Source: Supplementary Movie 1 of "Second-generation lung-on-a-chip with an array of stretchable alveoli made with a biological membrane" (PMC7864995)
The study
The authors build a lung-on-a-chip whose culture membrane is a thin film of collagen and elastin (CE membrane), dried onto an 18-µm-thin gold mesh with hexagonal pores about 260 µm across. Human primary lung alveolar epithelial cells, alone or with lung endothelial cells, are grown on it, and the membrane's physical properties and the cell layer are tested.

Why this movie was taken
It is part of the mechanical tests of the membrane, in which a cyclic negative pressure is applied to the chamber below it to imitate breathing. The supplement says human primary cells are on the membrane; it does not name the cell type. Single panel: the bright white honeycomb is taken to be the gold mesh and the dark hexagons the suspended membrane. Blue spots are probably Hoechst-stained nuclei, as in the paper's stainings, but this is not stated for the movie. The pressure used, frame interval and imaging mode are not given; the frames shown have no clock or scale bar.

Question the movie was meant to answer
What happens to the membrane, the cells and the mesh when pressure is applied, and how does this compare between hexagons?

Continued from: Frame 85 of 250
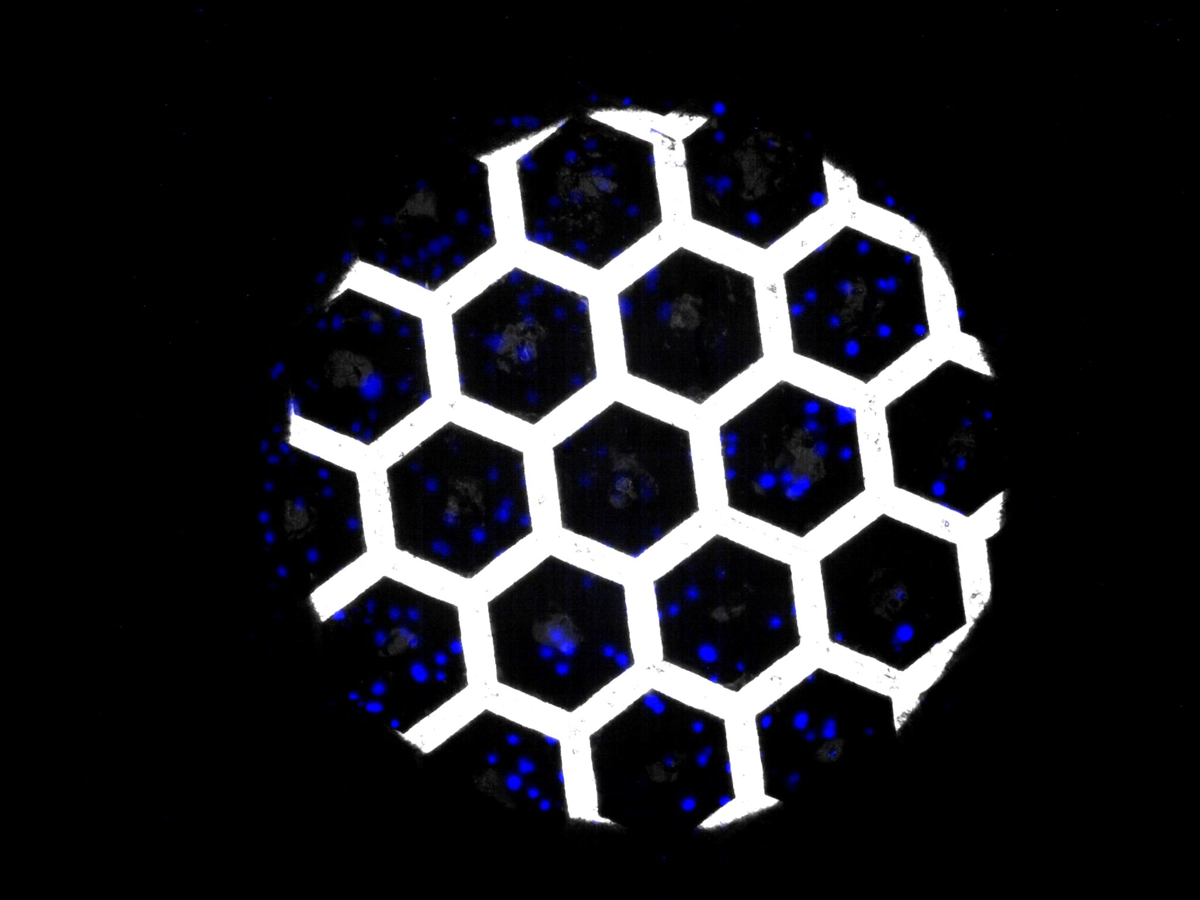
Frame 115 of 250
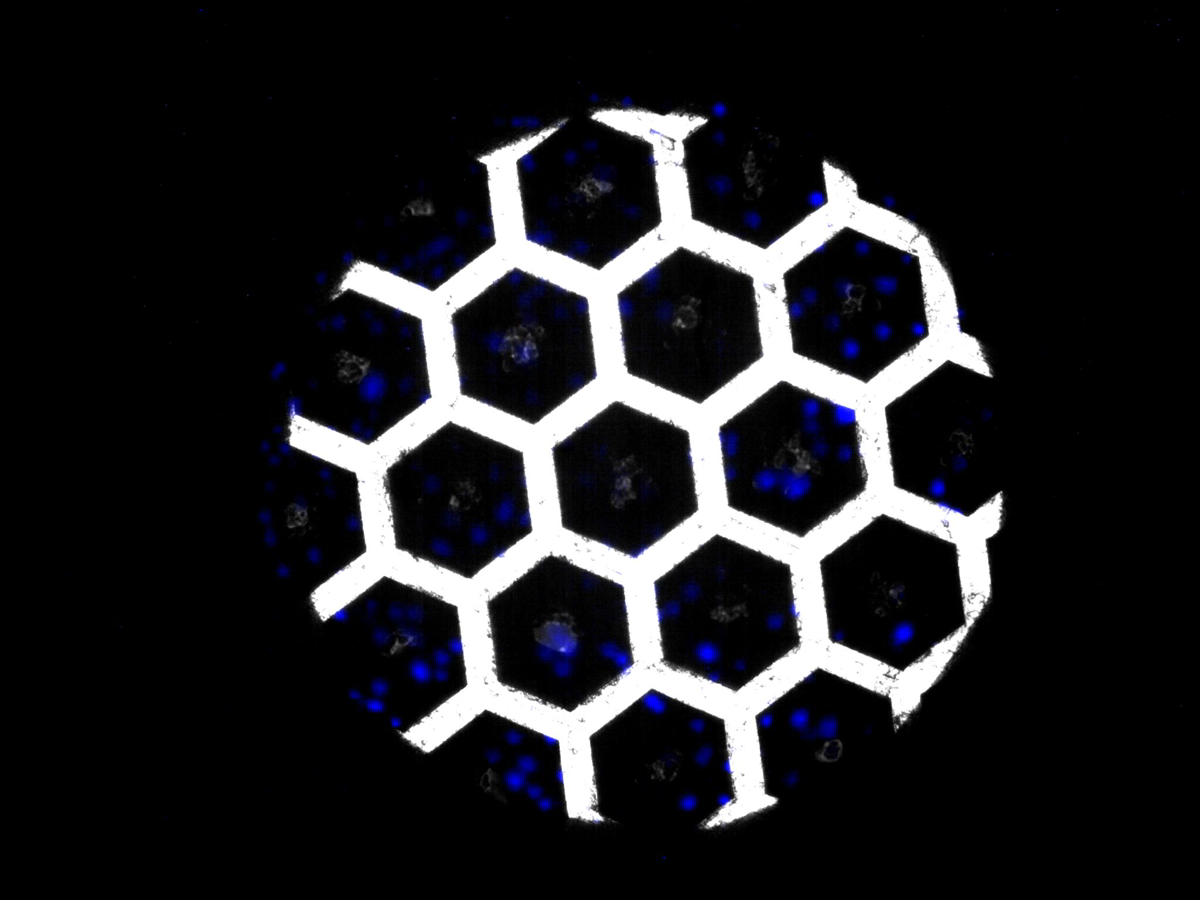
The film completes its second load stroke, keeps yielding slowly under load, and probably begins to recoil at the very end. By frame 90 the central texture has shrunk toward fine outlines and nuclei have blurred in place. The nuclei go on softening, more and more slowly, until about frame 112, so the slow phase of the first stroke repeats and is a regular part of the response. Creep of the collagen-elastin network or a slow rise in pressure could cause it. The mesh edges roughen again, increasing until about frame 110, later than most of the film's change, which supports a load-linked sag of the bars or a slow shift of focus.

By frame 115 many nuclei are crisper, including those beside the lower hexagon's central haze, while texture and mesh edges still look loaded. As at frame 54, nuclei lead, about 30 frames after loading; this revives a recording offset between the signals, though different focal sensitivity could contribute. Nuclei beside the bars again stay clearer than those near mid-span, in the upper-right hexagon as in others, so position within the pore explains much of the difference. Cells keep their neighbours, and no tear is visible.

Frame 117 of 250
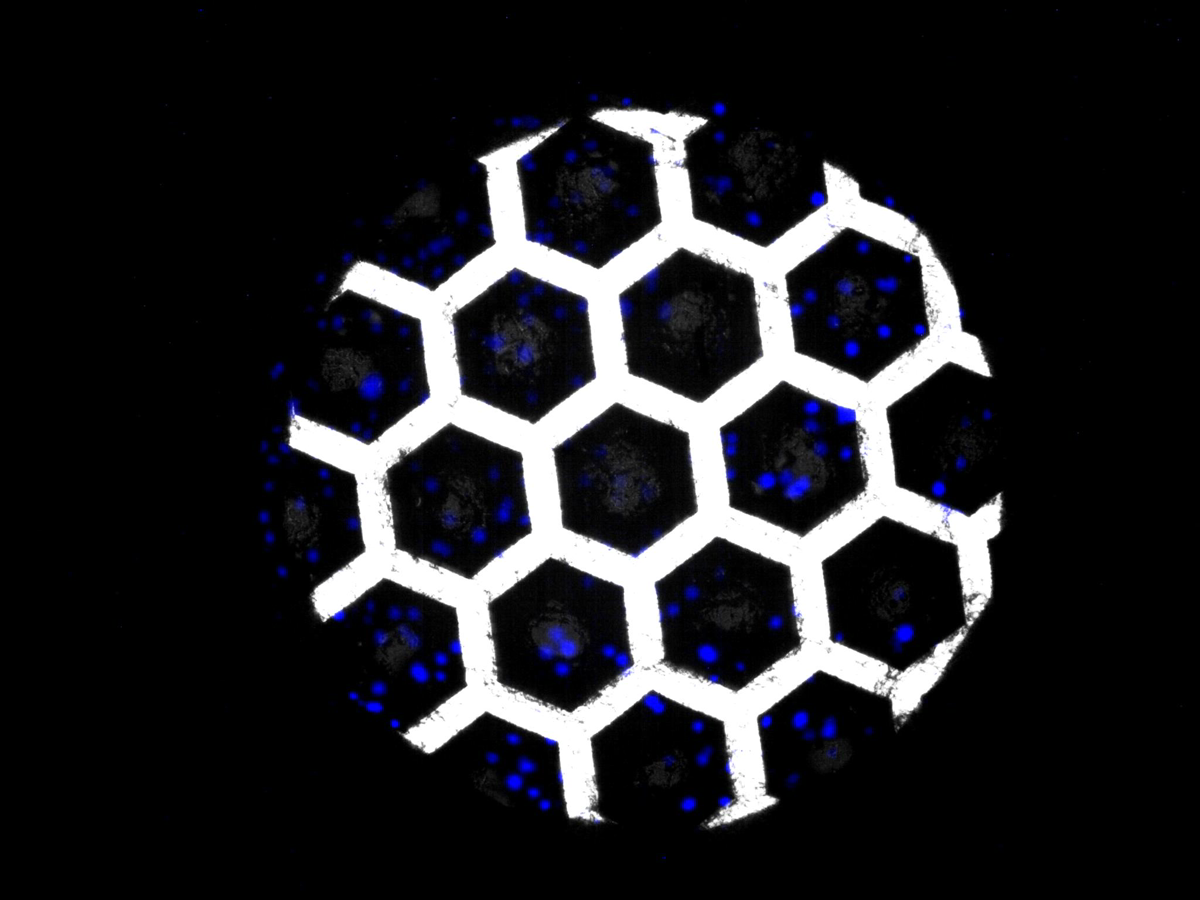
The film recoils for the second time, carrying its cells back toward the plane of the mesh, which confirms the release suspected at frame 115. Nuclei sharpen first, over two frames. The matrix and cell-surface texture then opens abruptly from fine outlines into a broad, dim central patch in almost every pore, as expected when a steep dome flattens and more of it lies nearly level. The patch still stops short of the bars, and the lower hexagon's central haze has only begun to separate into overlapping nuclei, so recovery is partial, lagging most at mid-span.

The cycle repeats: release follows doming by about 30 frames both times, and nuclei lead texture again. Stored elastic tension, probably largely in elastin, likely drives the return once pressure eases. Cells keep their neighbours, with no visible loss or tear.

Mesh edges roughen further in places while the film unloads, so their roughness does not simply track load; focus or bar tilt may contribute, weakening my sag reading.

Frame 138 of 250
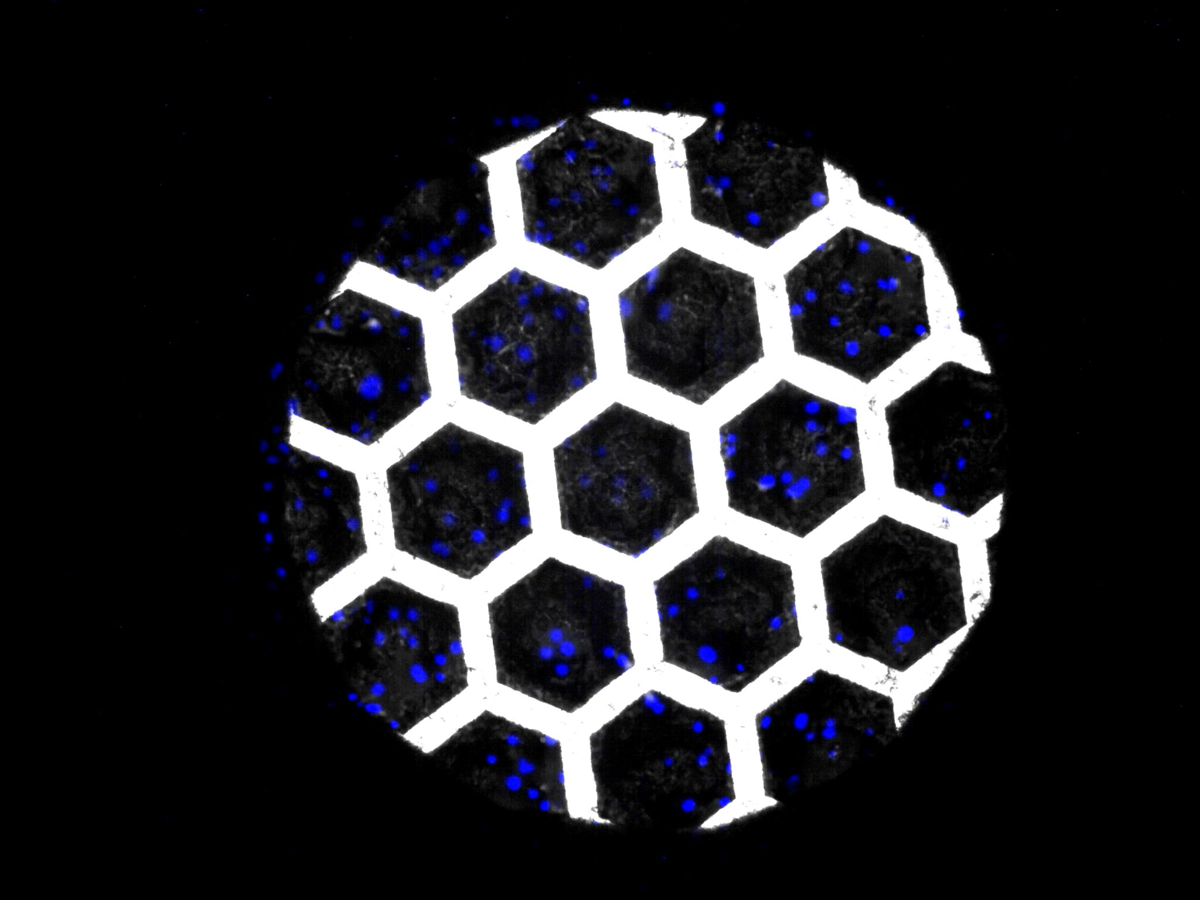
The film nearly completes its second recoil, with its cells still attached. By frame 121 the matrix and cell-surface texture has opened from central patches into broad webs, and by about frame 127 it touches the bars in many pores. The return then slows but goes on: texture near the bars keeps brightening until about frame 137, and nuclei are still sharpening at the end. This repeats the first cycle at the same pace, so the collagen-elastin network shows no obvious loss of recoil after two strokes, though residual strain is unmeasured.

Nuclei sharpen in their old arrangement, and the lower hexagon's haze again becomes four nuclei, arguing against detachment or rearrangement. The sparsely nucleated lower-right hexagon shows only a small central web until about frame 124, but its texture is dim throughout. Measured against its own final brightness it recovers about as fast as several other pores, so its film need not be softer. The left-hand pore again keeps its dark band, favouring a fixed fold over slow recovery.

Mesh edges clear early in recoil, as before, so their roughness follows the cycle, through slight bar sag or shifting focus.

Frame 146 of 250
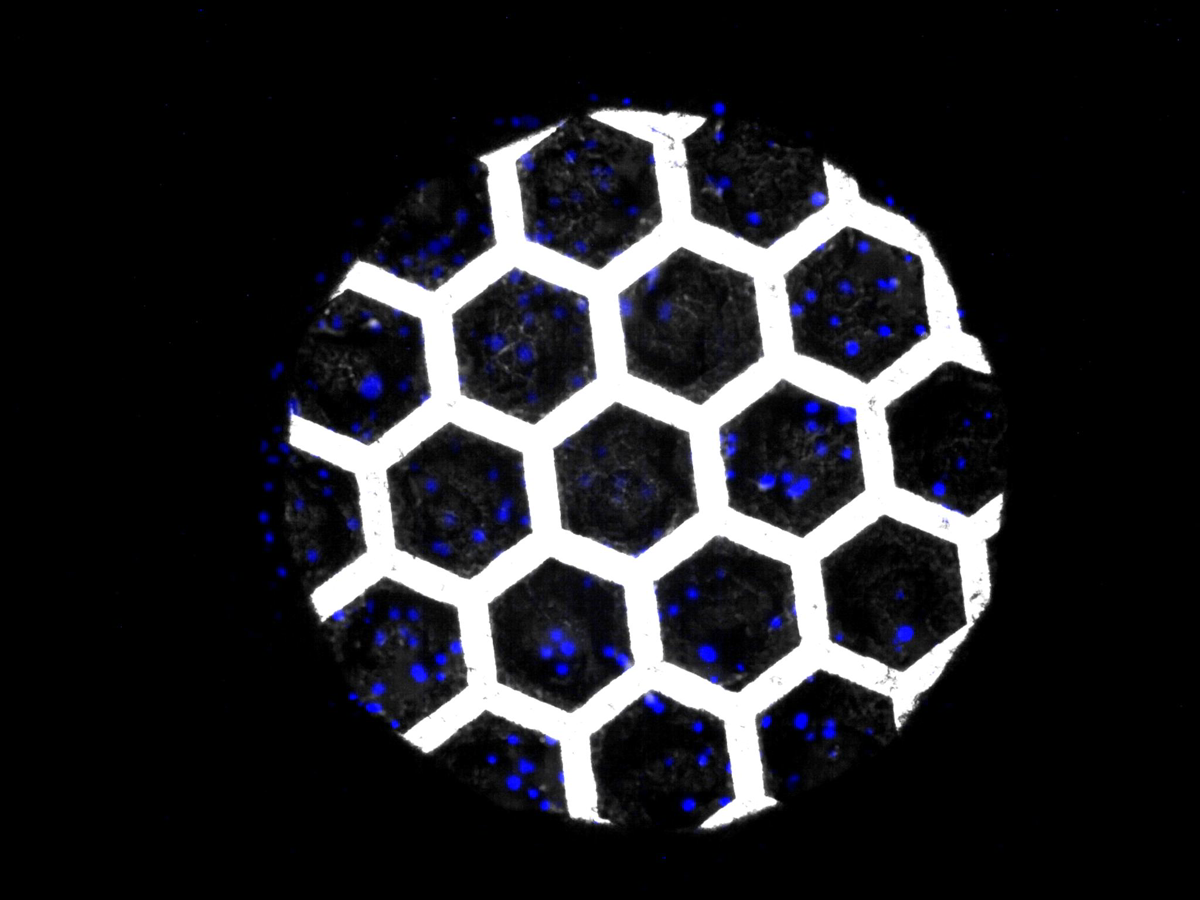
The film goes on flattening very slowly between strokes, with its cells attached, and the next load probably begins in the last frame. Until frame 145 the nuclei keep sharpening a little and the matrix texture brightens slightly beside the bars in most pores, so the tail of the second recoil is still running. The collagen-elastin network is close to balance at low load but has not fully reached it.

At frame 146 the nuclei soften across all pores at once, far more than they vary from frame to frame, and the upper members of the lower hexagon's four nuclei begin to merge. The texture does not yet react and still spreads to the bars. Nuclei also softened first in the first stroke, so this is most likely the onset of the third. Nuclei began to soften at frames 24 and 85, and again now, each 61 frames after the last. The pressure cycle therefore looks regular.

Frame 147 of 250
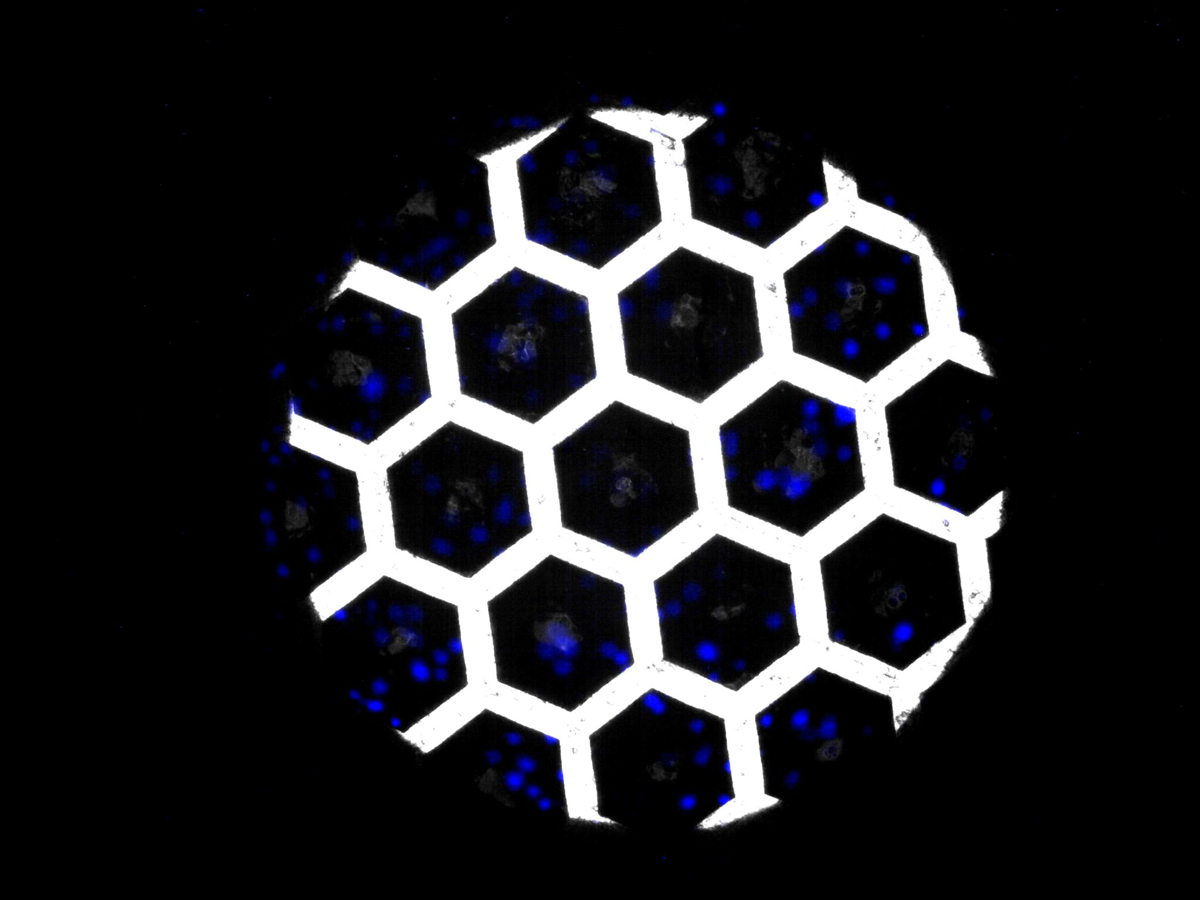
The film takes its third load stroke, bowing in every pore and carrying its cells along. Matrix and cell-surface texture that reached the bars one frame ago survives only as a central patch, probably the level apex, with rounded outlines that may be cell borders. In the lower hexagon, the upper nuclei of the group of four merge into haze while the lowest stays separate, so displacement is again greatest toward mid-span. Nuclei keep their neighbours, which argues against detachment, and no obvious tear appears.

The nuclei, which began to soften at frame 146, complete most of their blur now, so they lead the texture by about one frame. Their onsets keep an even spacing of 61 frames, whereas the texture collapses are 59 and 62 frames apart; the unevenness probably lies in the recording rather than in the pressure. The collagen-elastin network still yields as abruptly as before, with no sign of stiffening or failure, though strain is unmeasured. In the upper-right hexagon the nuclei near the bars stay clearest and those nearer its centre dim and blur, as in other pores.

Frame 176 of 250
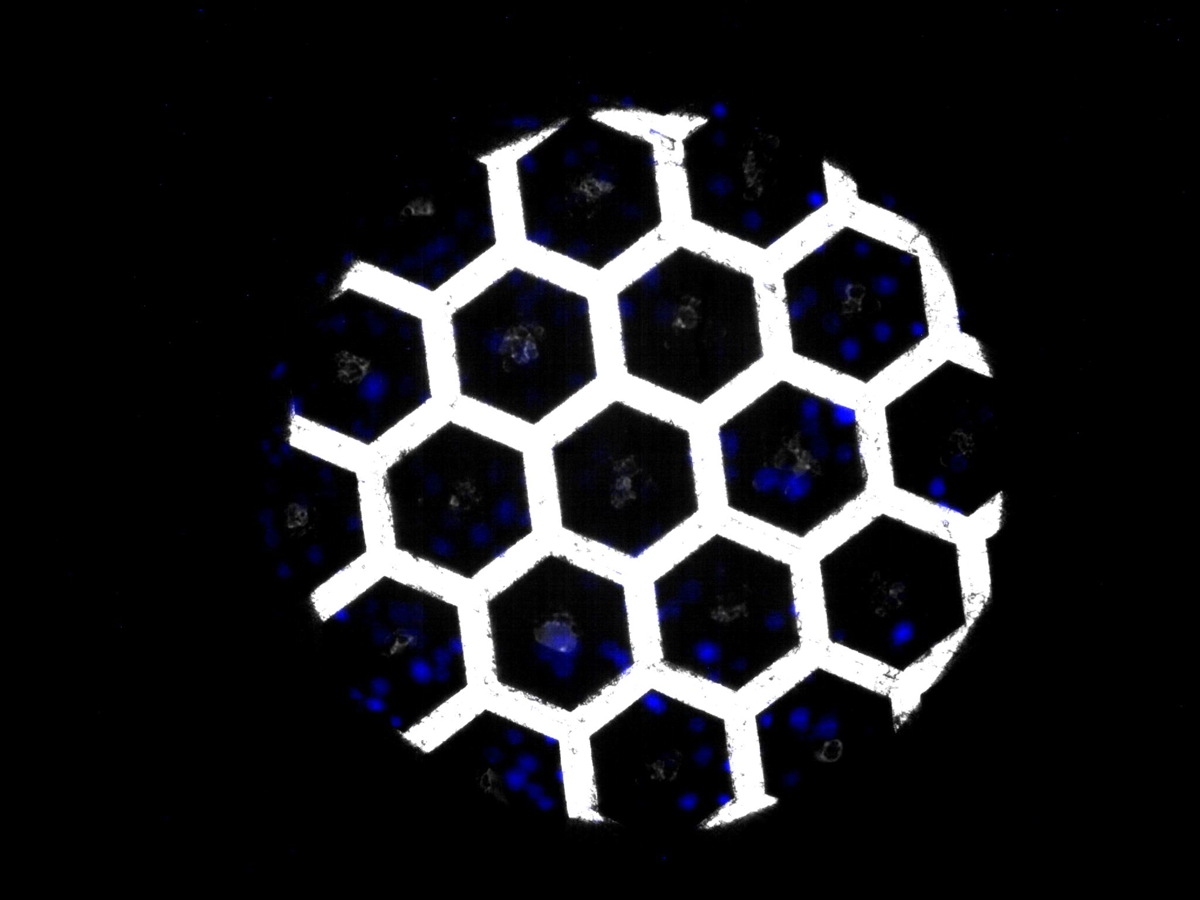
The film completes its third load stroke and then settles slowly, with its cells attached and probably under sustained stretch. By frame 152 the matrix and cell-surface texture has shrunk from central patches to fine rounded outlines. Nuclei on the flanks soften at a falling rate: about four fifths of this slow change is over by frame 161, and a faint remainder continues. The same course followed the first and second loads, so this slow phase is reproducible. It fits a mainly elastic collagen-elastin network with viscous creep, but a gradual final rise in pressure would look the same.

Recoil has not begun 29 frames after doming: the lower hexagon's central nuclei are still one haze. That fits the roughly 30-frame hold of earlier strokes.

Nuclei keep their neighbours and no tear is visible. Nuclei beside the bars remain the most distinct, in the upper-right hexagon as elsewhere. Mesh edges roughen gradually until about frame 170, after most of the texture change, so slight bar sag or focus shift probably follows the film's deflection.

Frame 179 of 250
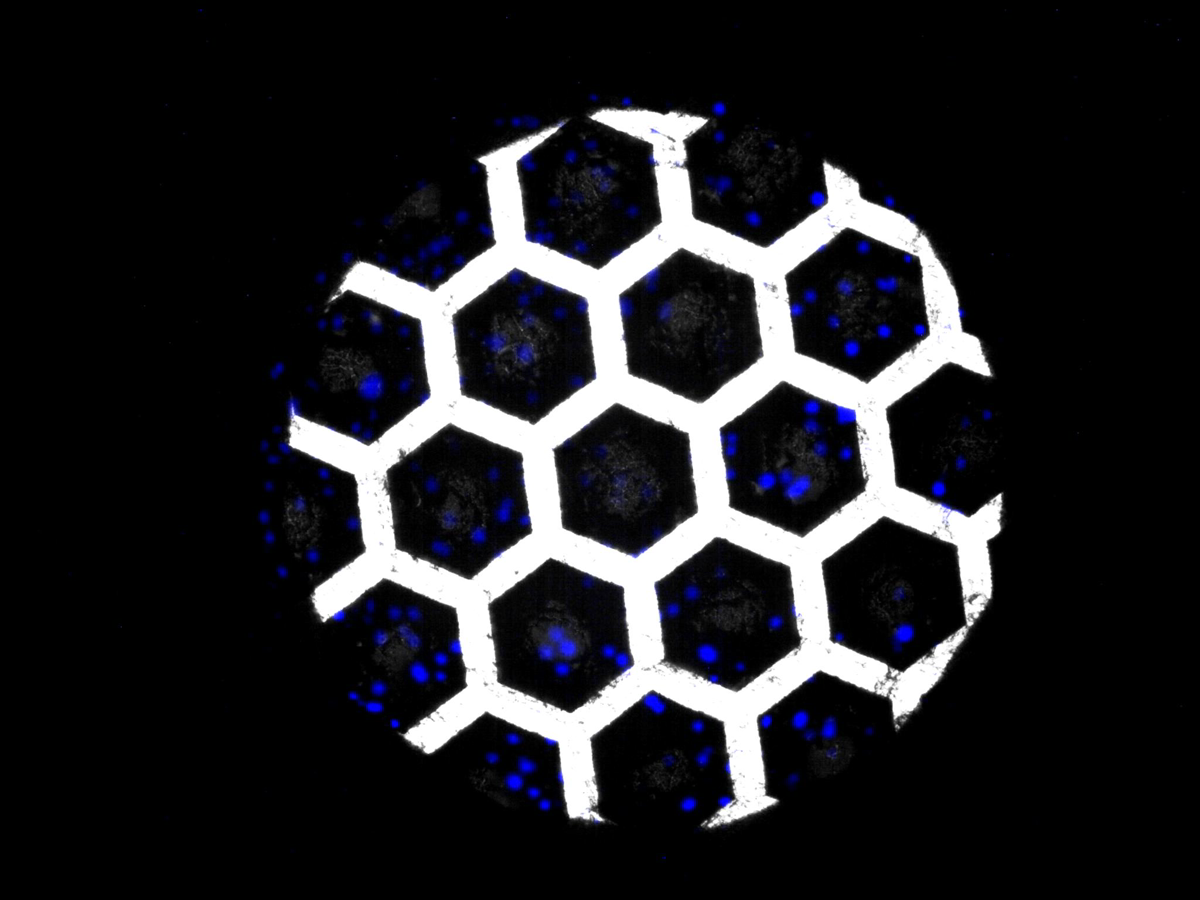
The film recoils for the third time as the load probably eases, lifting its cells back toward the mesh plane. Nuclei sharpen across the pores in one step at frame 177, and the lower hexagon's haze begins to resolve into its familiar group of four, so these cells stayed attached and kept their neighbours. The matrix and cell-surface texture stays confined to fine central outlines for two frames, then opens abruptly at frame 179 into broad, dim patches that still stop short of the bars. The domes are therefore flatter but not yet level.

Nuclei barely change as the texture opens, although real flattening should shift both. This favours signals recorded at different moments over different focal sensitivity, leaving the moment of release uncertain by about two frames.

Nuclei recover 30 frames after doming and texture after 32, as in the second stroke. Such repeatability suggests a steady pressure programme and elastic recoil without obvious fatigue or a tear, though strain remains unmeasured.

